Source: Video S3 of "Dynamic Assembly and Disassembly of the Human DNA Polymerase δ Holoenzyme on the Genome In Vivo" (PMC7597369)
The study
The authors track single labelled molecules of Pol δ (its catalytic subunit p125) and PCNA in nuclei of living human LOX melanoma cells, to study how the two bind the genome and each other.

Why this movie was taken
Videos S3 and S4 are cited for cells co-expressing Halo-PCNA and catalytically dead SNAP-Pol δ (D402A, D602A, D757A: no polymerase or exonuclease activity). The file shows one greyscale channel; whether it is Pol δ Dead (SNAP-Cell 647-SiR) or PCNA (JF549) is not stated. Labelling is sparse. Sharp spots are chromatin-bound molecules; fast-diffusing ones blur. Only S-phase cells were imaged, at room temperature, under continuous HILO illumination with 500 ms exposures alternating between channels. The printed clock runs 0 to 297 s over 300 frames (about 1 s per frame; the methods imply about 1.3 s per channel). Camera pixel 84 nm; no scale bar, movie scaling unknown.

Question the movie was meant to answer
When the polymerase is catalytically inactive, where and for how long do single labelled molecules stay bound in the nucleus?

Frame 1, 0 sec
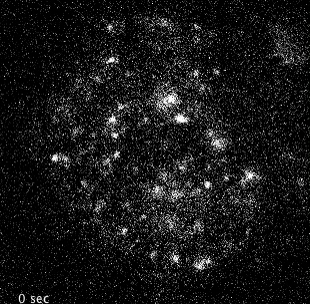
This is the nucleus of a living S-phase melanoma cell, seen through a sparse sample of one labelled replication protein, either catalytically dead Pol δ or PCNA. From other work, PCNA is a ring-shaped clamp that a loader closes around DNA at primer ends, and Pol δ docks on it and extends the primer, mainly making Okazaki fragments on the lagging strand [PMC7048817]. When a fragment is finished the polymerase can leave, while PCNA may stay for nick processing; in yeast it is unloaded after ligation [PMC4534484]. The dead enzyme can neither add nor remove nucleotides, so the experiment asks whether residence depends on catalysis or mainly on docking to clamp and DNA. Endogenous Pol δ, if still present, could keep replication going.

At the start, roughly twenty to forty molecules or small groups, depending on how bright a spot must be to count, already hold still enough during the 500 ms exposure to form spots across the nucleus, consistent with binding at many dispersed sites. Broader bright patches could be several molecules in one replication domain, or molecules out of focus; the weak haze is probably freely diffusing protein. A central area with few spots, bordered by several, may be a nucleolus: nothing here marks it, but in the companion recording of the same nucleus (Video S4) diffuse labelled protein is largely excluded from it. One frame cannot give dwell times; those need spots that persist or vanish, with bleaching also ending tracks.

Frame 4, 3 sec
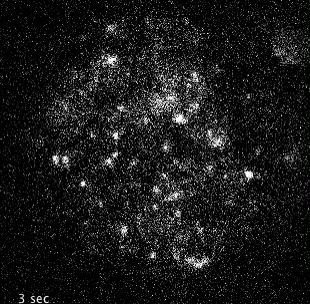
Two populations are separating on the seconds scale: molecules held on chromatin and others whose visible stay is brief. Several spots, including the bright one below the broad upper patch, a close pair left of centre and one near the lower left edge, keep almost the same place for 3 s. A free nuclear protein would blur within one exposure, so these are probably tethered to DNA or to clamps, moving only as much as chromatin does. If this is the dead polymerase, docking alone would be enough for such stays; if PCNA, they would fit loaded rings.

Other sites turn over. A sharp spot right of centre is lost by 1 s, and one left of centre fades after 1 s. The upper patch also dims, so it may have held several molecules. Unbinding, bleaching or leaving focus could each explain these losses. Meanwhile a spot emerges inside the sparse central area and persists, which weakens the nucleolus reading without excluding it, since the molecule could lie above or below a nucleolus.

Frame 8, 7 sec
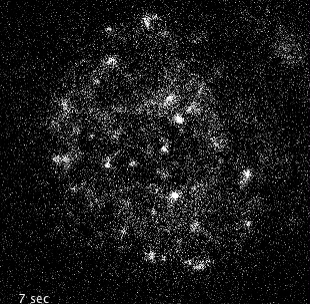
Some molecules now have visible stays of at least 7 s, while exchange continues around them. The bright spot below the upper patch and the close pair left of centre hold their sites throughout, and the molecule in the sparse central area persists too. A sharp molecule in the lower left of the nucleus dims after 4 s but still gives signal at its site at 7 s, so dimming need not mean release. Such stays fit retention on clamp or DNA; if this is dead Pol δ, they would not require nucleotide addition.

Other stays end quickly: one molecule right of centre is bright only around 4 s. New arrivals include a molecule at the lower right, visible from 5 s, and another at the upper rim from 6 s. At the right rim, a bright spot dims, becomes diffuse at 5 s, then returns close by, elongated. Rebinding, local movement, a focus change or dye blinking could explain this, so apparent dwell times may be too short. Below centre, an elongated signal tightens into one bright spot, perhaps a molecule settling or one of two neighbours leaving.

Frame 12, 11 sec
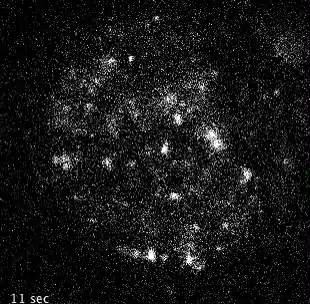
A chromatin region right of centre keeps its labelled protein through a brief dip while other sites lose theirs. This site has been bright from the start and dims only at 7 s; it is bright again by 8 s and resolves into two neighbouring lobes by 11 s. At least two molecules are probably bound close together, as expected in a replication domain where many clamps serve nearby forks. The one-second dip is more easily explained by blinking, chromatin moving through focus or quick replacement than by emptying and refilling of the whole domain.

The longest stays now reach about 11 s: the molecule below the upper patch and the lower member of the pair left of centre still hold their sites, while the pair's upper member is fading. The molecule in the sparse central area also remains. Below centre, the molecule that tightened by 7 s persists with fluctuating brightness, so dimming alone does not mark release.

Shorter visits continue. The lower-right molecule seen from 5 s is gone at 11 s, a stay of about 5 s. Another in the lower nucleus peaks at 8 to 9 s, then fades, while one near the upper left rim emerges at 9 s and sharpens. Unbinding, bleaching and focus loss remain unresolved.

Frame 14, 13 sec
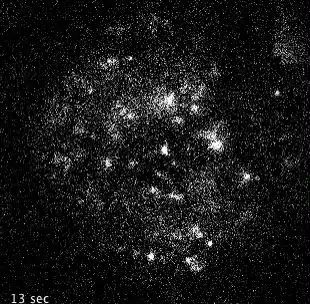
Labelled molecules at neighbouring sites are released or lost independently, which suggests that a replication domain does not bind or shed them as one unit. In the paired cluster right of centre, the upper lobe becomes diffuse by 13 s while the lower one stays compact; this supports at least two molecules there, one of which has probably unbound, bleached or left focus.

Near the bright upper patch, a molecule appears at 12 s and holds its site at 13 s, while its long-lived neighbour just below the patch dims. The patch itself brightens again, so its earlier dimming was not a lasting loss. A group at the left rim of the nucleus is unchanged at 12 s and dimmer at 13 s.

The molecule in the sparse central area stays sharp, and the lower member of the pair left of centre remains, now for about 13 s. If this is dead Pol δ, such stays need no catalysis of its own. Below centre, the signal spreads at 13 s, possibly through local movement or a second molecule.

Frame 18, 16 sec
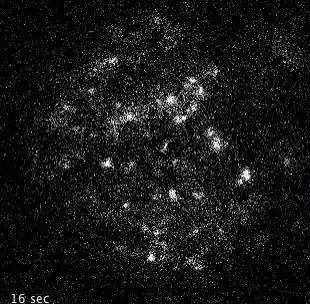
Binding sites regain signal after apparent losses, so a second of dimming is not reliable evidence of release. In the paired cluster right of centre, the upper lobe is bright again by 14 to 15 s and both lobes resolve at 16 s. My suggestion that one molecule there had probably been lost at 13 s was therefore premature. Blinking, chromatin moving through focus, or a new molecule docking nearby could each restore it.

The molecule in the sparse central area loses its compact form, dimming at 14 s, blurring at 15 s and leaving a thin, faint streak at 16 s. It may be loosening from its site, moving with chromatin or drifting out of focus. By contrast, a sharp lower-right molecule holds through 15 s and is gone at 16 s, as abrupt unbinding or bleaching would produce.

Just below the upper patch, the long-lived site brightens and broadens from 14 s, possibly as a second molecule joins. The lower member of the pair left of centre persists, for about 16 s.

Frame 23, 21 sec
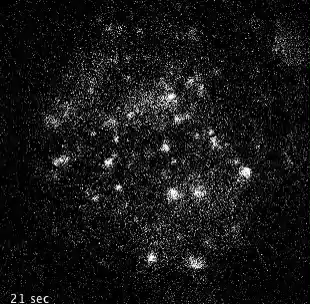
Molecules that seemed to be leaving turn out to be still held, so real residence outlasts many of the dimmings. The molecule in the sparse central area regains compact signal at 17 s and stays through 21 s at nearly the same site, so my suggestion that it was loosening now looks less likely than brief motion, defocus or blinking, although quick replacement is possible. The lower member of the pair left of centre dims only partly at 17 to 18 s and recovers, extending occupancy there to about 21 s. If this is dead Pol δ, docking without its own catalysis could sustain such stays.

Exchange continues elsewhere. The left-rim site, occupied earlier and dim from 13 to 16 s, regains compact signal at 17 s and keeps it, by new binding or recovery of a molecule still held. The site just right of the bright molecule below centre strengthens at 20 to 21 s, probably by new binding or refocusing. Beside the long-lived site below the upper patch, a compact molecule lasts through 20 s, then is lost. In the lower left, one spot vanishes after 19 s as another appears nearby at 20 s: loss plus a new arrival, or one molecule relocating.

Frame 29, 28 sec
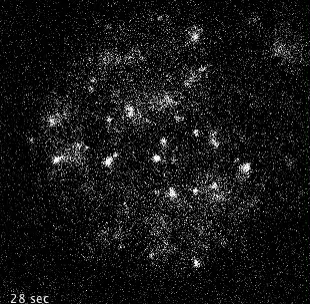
Retention and exchange now occur side by side in the sparse central area. Its long-lived molecule is compact at 22 to 24 s, then weakens; at 28 s a dimmer spot lies slightly above its site, with a new, brighter one below. Local chromatin motion plus a second molecule docking would explain this, but relocation of the first and arrival of another is equally possible, so continuous residence is secure only to about 26 s.

The pair left of centre is firmer: its lower member holds to 28 s, and the upper resolves again from 24 s. Left of the upper patch, another site has kept signal since about 13 s and stands out more clearly from 24 s. If this is dead Pol δ, such stays would need no catalysis of its own, though replacement at a shared clamp could mimic one long stay.

Elsewhere, a site at the upper rim gains signal from about 23 s. A molecule near the lower edge is bright to 26 s, then dims by about half without leaving its site, while its diffuse neighbour becomes compact, consistent with settling, refocusing or new binding.

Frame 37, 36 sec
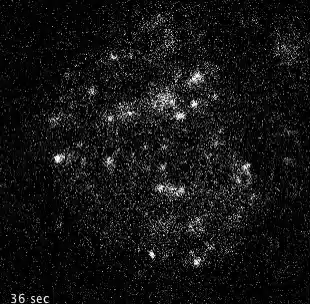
Labelled molecules leave the sparse central area one by one, while a long-held site just below the upper patch keeps its protein through another dip. In the central area, the upper molecule holds until 33 s, weakens to a streak at 35 s and is nearly gone at 36 s. The lower one dims sharply at 29 s, recovers by 32 s, then is lost by 35 s. Because their fading is not synchronous, individual unbinding, blinking or bleaching probably contributes, though a focus change could explain the shared final loss.

Meanwhile, the site below the patch, occupied since the start, dims at 28 to 30 s, is bright again at 31 s and stays so, for about 36 s of occupancy; a molecule blinking or leaving focus, or quick replacement at a lasting clamp, would explain the dip. A second molecule appears nearby at 33 s and remains, probably by new docking or refocusing.

The pair's lower member left of centre dims yet also extends occupancy to 36 s, and a lower-edge molecule holds throughout. If this is dead Pol δ, such stays would not require its own catalysis. An upper-rim molecule, by contrast, is seen only from about 31 to 34 s.

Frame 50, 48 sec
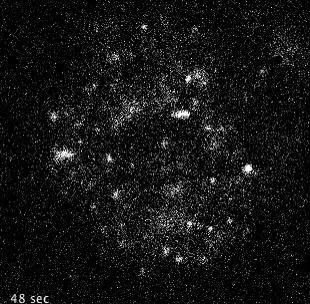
Two occupied chromatin sites appear to gain a second labelled molecule beside the first. Just below the upper patch, the compact spot, occupied since the start and bright again since 31 s, lengthens by 41 s and keeps that form to 48 s. At the left rim, a molecule broadens at 40 s and resolves into two lobes at 44 s. Other spots stay round, so whole-nucleus motion is an unlikely cause; clustered clamps in a replication domain would explain it, though local chromatin movement could contribute.

Left of centre, a molecule dims at 41 to 44 s, then sharpens at the same site by 46 s, again favouring retention over release. If this is dead Pol δ, it would need no catalysis of its own to stay. Its new neighbour is bright from 40 to 45 s and weak from 46 s.

The right-rim site nearly empties at 41 s, then holds one bright molecule from 44 s, either new docking or the old one blinking or refocusing. Both bright lower-edge molecules are lost by 44 s, separately.

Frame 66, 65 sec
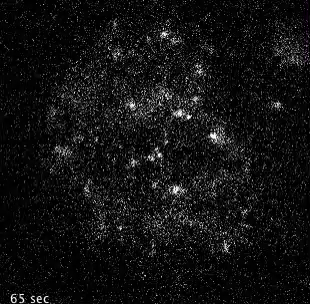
Chromatin sites regain or keep labelled protein even as individual molecules there change. Below centre, the nearly empty site refills by 51 s, stays broad through 57 s, and tightens to one compact spot by 62 s. Several molecules probably docked there and some were then lost, with refocusing also possible. Just below the upper patch, occupancy has lasted since the start and now reaches about 65 s without falling to background, and the elongated signal resolves into two spots at 53 s and again at 65 s, supporting my earlier reading of two neighbouring molecules. If this is dead Pol δ, its own catalysis is not needed for such stays, although exchange at a shared clamp could extend them.

Left of the patch, a site that weakened after about 36 s is bright again by 51 s and remains. Left of centre, the long-held molecule weakens from 51 s and is no longer distinct by about 60 s, while its neighbour, weak at 46 to 49 s, is bright again from 50 to about 59 s. The right-rim molecule dims after 53 s, lingers to 62 s and is faint at 65 s. Unbinding or bleaching could end either stay.

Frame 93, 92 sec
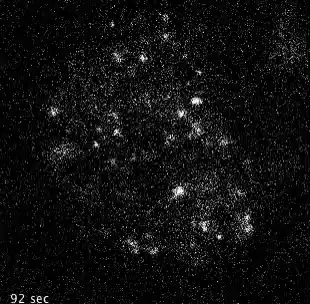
Chromatin keeps taking up labelled protein while earlier molecules are lost: more than twenty compact sites are occupied at 92 s, about half of them at or close to sites already occupied at 65 s and the rest new. HILO excites only part of the nucleus, so unbleached molecules diffusing in probably renew the bound set, partly at the same chromatin regions.

Below centre, the site weakens to a faint patch at 73 s, recovers by 77 s, and is bright and compact at 88 to 92 s. Just below the upper patch, the pair is indistinct at 77 to 82 s and stays weak until one bright spot returns at about 91 s, so continuous occupancy is no longer secure; rebinding, blinking or refocusing could restore either site. The molecule above and to its right is steadier, seen from 65 to 92 s. If this is dead Pol δ, its own catalysis is not required for that retention.

The central cluster is gone by 69 s. An upper-rim molecule holds from 66 to 87 s, then dims sharply by 88 s, while a left-rim site refills by 88 s and new sites light up in the lower right by 92 s.

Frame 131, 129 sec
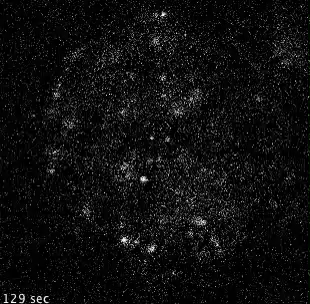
Losses slowly outpace new binding: fewer labelled molecules hold compact positions on chromatin by 129 s than at 92 s, and several former sites show only diffuse signal. Total labelled signal in the nucleus falls steadily over the same time, as bleaching under continuous illumination would produce, so this need not mean fewer replication sites; slight defocus could add to it.

The site below centre weakens at 97 s, becomes very bright and elongated at 104 s, is bright again at 117 s, then fades by 124 s and is empty at 129 s. This fits several molecules docking and leaving at one cluster. Near the centre, a neighbouring site keeps signal from 92 to 129 s, faintly at 115 to 119 s and at the end. If this is dead Pol δ, such occupancy needs no catalysis of its own, though exchange could sustain it.

Just below the upper patch, the spot stays compact to about 117 s, then spreads, while the steady molecule above and to its right dims at 97 s and is lost by about 101 s, with a brief return near 115 s. New binding continues: a sharp molecule appears left of the emptied site by 129 s.

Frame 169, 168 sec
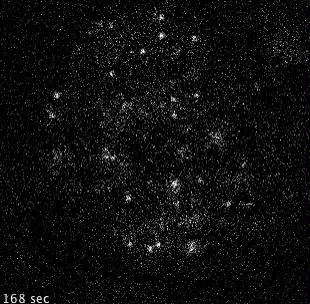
Chromatin regains labelled protein at many dispersed sites, so the net loss I described at 129 s did not last. Bound molecules become sparse in the lower nucleus at 154 to 161 s, yet about twenty compact sites are visible across the nucleus by 168 s. Unbleached protein binding from the mobile pool probably contributes. Uniform defocus fits poorly, because upper molecules stay sharp at 161 s, though a local height change could matter.

At the lower edge, one site holds signal from 129 to 149 s, is empty at 154 to 161 s, then has two neighbouring spots at 168 s. Above and left of centre, another stays occupied from about 146 to 161 s and is diffuse at 168 s; just below it, a site occupied by 154 s resolves into two lobes. If this is dead Pol δ, such stays need no catalysis of its own, though exchange may lengthen them.

The sharp molecule below centre is lost within about 2 s of 129 s. A second sharp molecule lower and to the left appears at 130 s, while the first is still at its site, so this is a new arrival and not one molecule relocating.

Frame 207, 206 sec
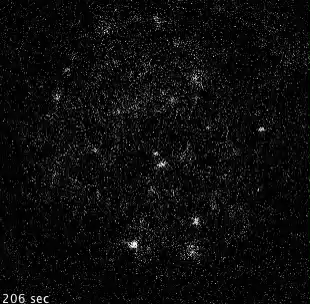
Some chromatin sites keep labelled protein for tens of seconds while the overall bound pool shrinks again: the recovery I noted at 168 s was temporary, and only about ten compact sites remain at 206 s. Bleaching, fluctuating binding from a small labelled pool and defocus could all contribute.

At the left rim, the upper of two neighbouring sites is occupied throughout, about 38 s, weakening at the end; the lower holds to 192 s, is faint at 200 s and gone by 206 s. If this is dead Pol δ, such retention needs no catalysis of its own, though exchange could sustain it.

At the lower edge, two close molecules are present by 181 s. The left one dominates until 192 s and is then lost, while the right site brightens by 200 s, suggesting independent turnover in one cluster, although a local shift remains possible. Near the centre, a new pair is bound by 200 s and its lower member strengthens. By contrast, a very bright lower-right molecule at 174 s is gone by 181 s.

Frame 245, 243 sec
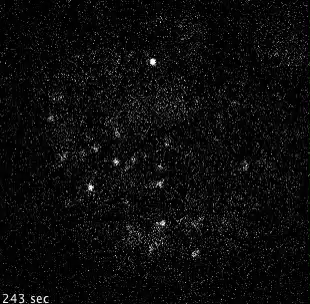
Chromatin keeps releasing and regaining labelled protein, and one site stands out for its persistence. At the left rim, the upper site, well lit at 168 s, stays clear to about 211 s; after that its signal is weak and intermittent, falling to background near 215 s, with traces to 243 s. Secure occupancy since 168 s is therefore about 43 s. If this is dead Pol δ, it would need no catalysis of its own, though exchange at a lasting clamp could sustain it. Its lower neighbour, which I called gone by 206 s, shows signal at 211 s and again at 243 s, so that loss was probably blinking, defocus or rebinding.

Near the centre, the pair is lost by about 211 s, but two sites are occupied there from 225 s. The lower persists to 243 s while the upper fluctuates, suggesting repeated docking in one cluster. Left of the upper patch, a very bright molecule binds at about 221 s and is lost abruptly near 234 s.

Bound molecules are few at 211 s, more numerous at 225 s, then fewer again, so bleaching alone cannot explain the changes. On the right, a site occupied from 211 s appears as a close pair from 216 to 220 s, then fades, and a very bright upper molecule appears by 243 s.

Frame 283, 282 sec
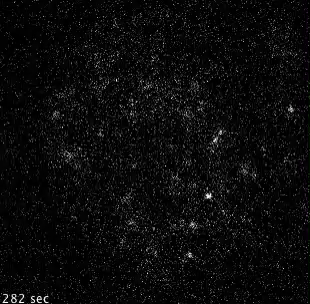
Stable occupancy now concentrates at a few chromatin sites while most of the labelled bound pool turns over or is lost. Left of centre, a site already occupied by about 235 s holds signal to 274 s, a stay of about 40 s; it is broadened at 263 s, as if a second molecule joined, and is empty by 275 s. Its upper neighbour stays weak until 263 s, strengthens from 265 s to a peak at 275 s and is gone at 282 s. The lower ends abruptly while the upper is brightest, which argues against a shared focus change. If this is dead Pol δ, such a stay needs no catalysis of its own, though exchange could lengthen it.

At the lower edge, a spot turns diffuse at 250 s, becomes very bright and elongated at 257 s, and stays bright to about 265 s. It is empty by 267 s, bright again for about 3 s near 273 s, and flickers on and off at nearly the same place to 282 s. Several molecules probably dock in turn at one cluster, although blinking could contribute.

The bright upper molecule is gone by 250 s. A new one is sharp right of the lower centre at 282 s, so binding continues, although only a handful of compact sites remain, consistent with progressive bleaching.

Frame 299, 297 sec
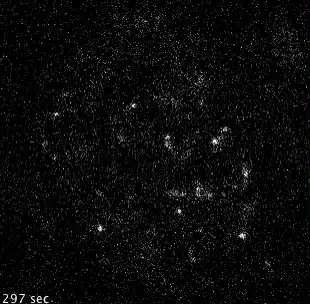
Chromatin regains labelled protein as the movie ends: about a dozen compact sites are occupied at 297 s, so the low count at 282 s was partly a fluctuation, not bleaching alone. Right of centre, a paired site is weak at 285 to 287 s, then holds one bright molecule from 288 s with its upper neighbour visible again by 293 s. Toward the right side, a molecule sharpens by 287 s and keeps its site to the end, about 10 s. The cluster below centre that I described as emptied at 129 s is occupied again from about 289 to 296 s, and a molecule just beneath it lasts from 288 s despite dimming at 294 s. Docking or refocusing could start these stays; the recording cuts short those still present at the end.

Exchange stays fast elsewhere: a lower-edge site is very bright at 285 s and lost by 287 s, and sharp molecules appear at lower left and lower right by 297 s.

Across the movie, compact occupancy lasts from seconds to about a minute at dispersed sites, some of them used repeatedly. If this is dead Pol δ, docking could sustain it without its own catalysis; bleaching, blinking and exchange keep true dwell times uncertain.

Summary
In S phase, PCNA rings are loaded onto DNA and Pol δ docks on them to extend primers, mainly on Okazaki fragments. The movie follows a sparse sample of one of these proteins, dead Pol δ or PCNA. At 0 s, roughly twenty to forty compact spots, single molecules or small groups, were held at dispersed nuclear sites, above a haze that is probably mobile protein. Many visits lasted only seconds, such as a lower-right molecule seen from 5 to about 10 s. Other sites stayed occupied longer: one just below the upper patch from 0 to about 65 s without falling to background, one at the left rim for about 45 s (to 211 s), and one left of centre for about 40 s (235 to 274 s). Neighbouring sites gained and lost signal separately. The bound pool fluctuated as it declined: counted with one fixed brightness cut-off, 42 compact spots at 0 s, 27 at 92 s, 20 at 168 s, 9 at 206 s, 6 at 282 s and 12 at 297 s. Total labelled signal in the nucleus fell by about 70%, so bleaching probably drove the decline, while new binding partly refilled the pool.

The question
This movie answers it partly. Labelled molecules stop at scattered sites across the nucleus, and visible occupancy runs from about 1 s to about a minute. In the companion recording of the same nucleus (Video S4, presumably the other protein), bound sites coincide with those here far more than by chance: the two maps correlate at 0.64 aligned and about 0.15 when shifted. Both proteins therefore probably use the same chromatin regions, although leakage between channels was not tested. If this is dead Pol δ, retention does not need its own catalysis; if it is PCNA, the movie says nothing direct about how long the polymerase stays. Blinking, bleaching and focus loss can shorten apparent stays, while exchange or neighbouring molecules can lengthen them, so the 65 s occupancy may not be one molecule. Active Pol δ, an identified channel and a bleaching control are needed to measure any effect of catalysis.

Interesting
1. The same regions are occupied again minutes apart. The nucleus drifts by up to about 6 pixels; once this is removed, maps of bound sites from the first and last minute correlate at 0.40, against about 0.05 when shifted by 15 to 20 pixels. Right of centre, at the right rim and below centre, sites used early hold molecules again near the end. Lasting replication domains could recruit molecules repeatedly. Confidence is fairly high for the reuse and moderate for the cause. Registering tracks to a dense PCNA or EdU image would test it.

2. Close neighbours come and go separately, for example left of centre at 235 to 282 s, where the lower site empties as the upper is brightest. Clamps in one domain may turn over independently. Confidence is moderate, because blinking looks similar. Two-colour labelling of the same protein, with immobilised dye controls, would test it.

3. The mostly sparse central area holds compact molecules, for example at 13 and 297 s. In the companion recording the diffuse protein is also largely excluded from it, which favours a nucleolus with bound molecules inside, above or below it; a poorly replicating region remains possible. Confidence is low to moderate. A nucleolar marker and three-dimensional tracking would separate these.

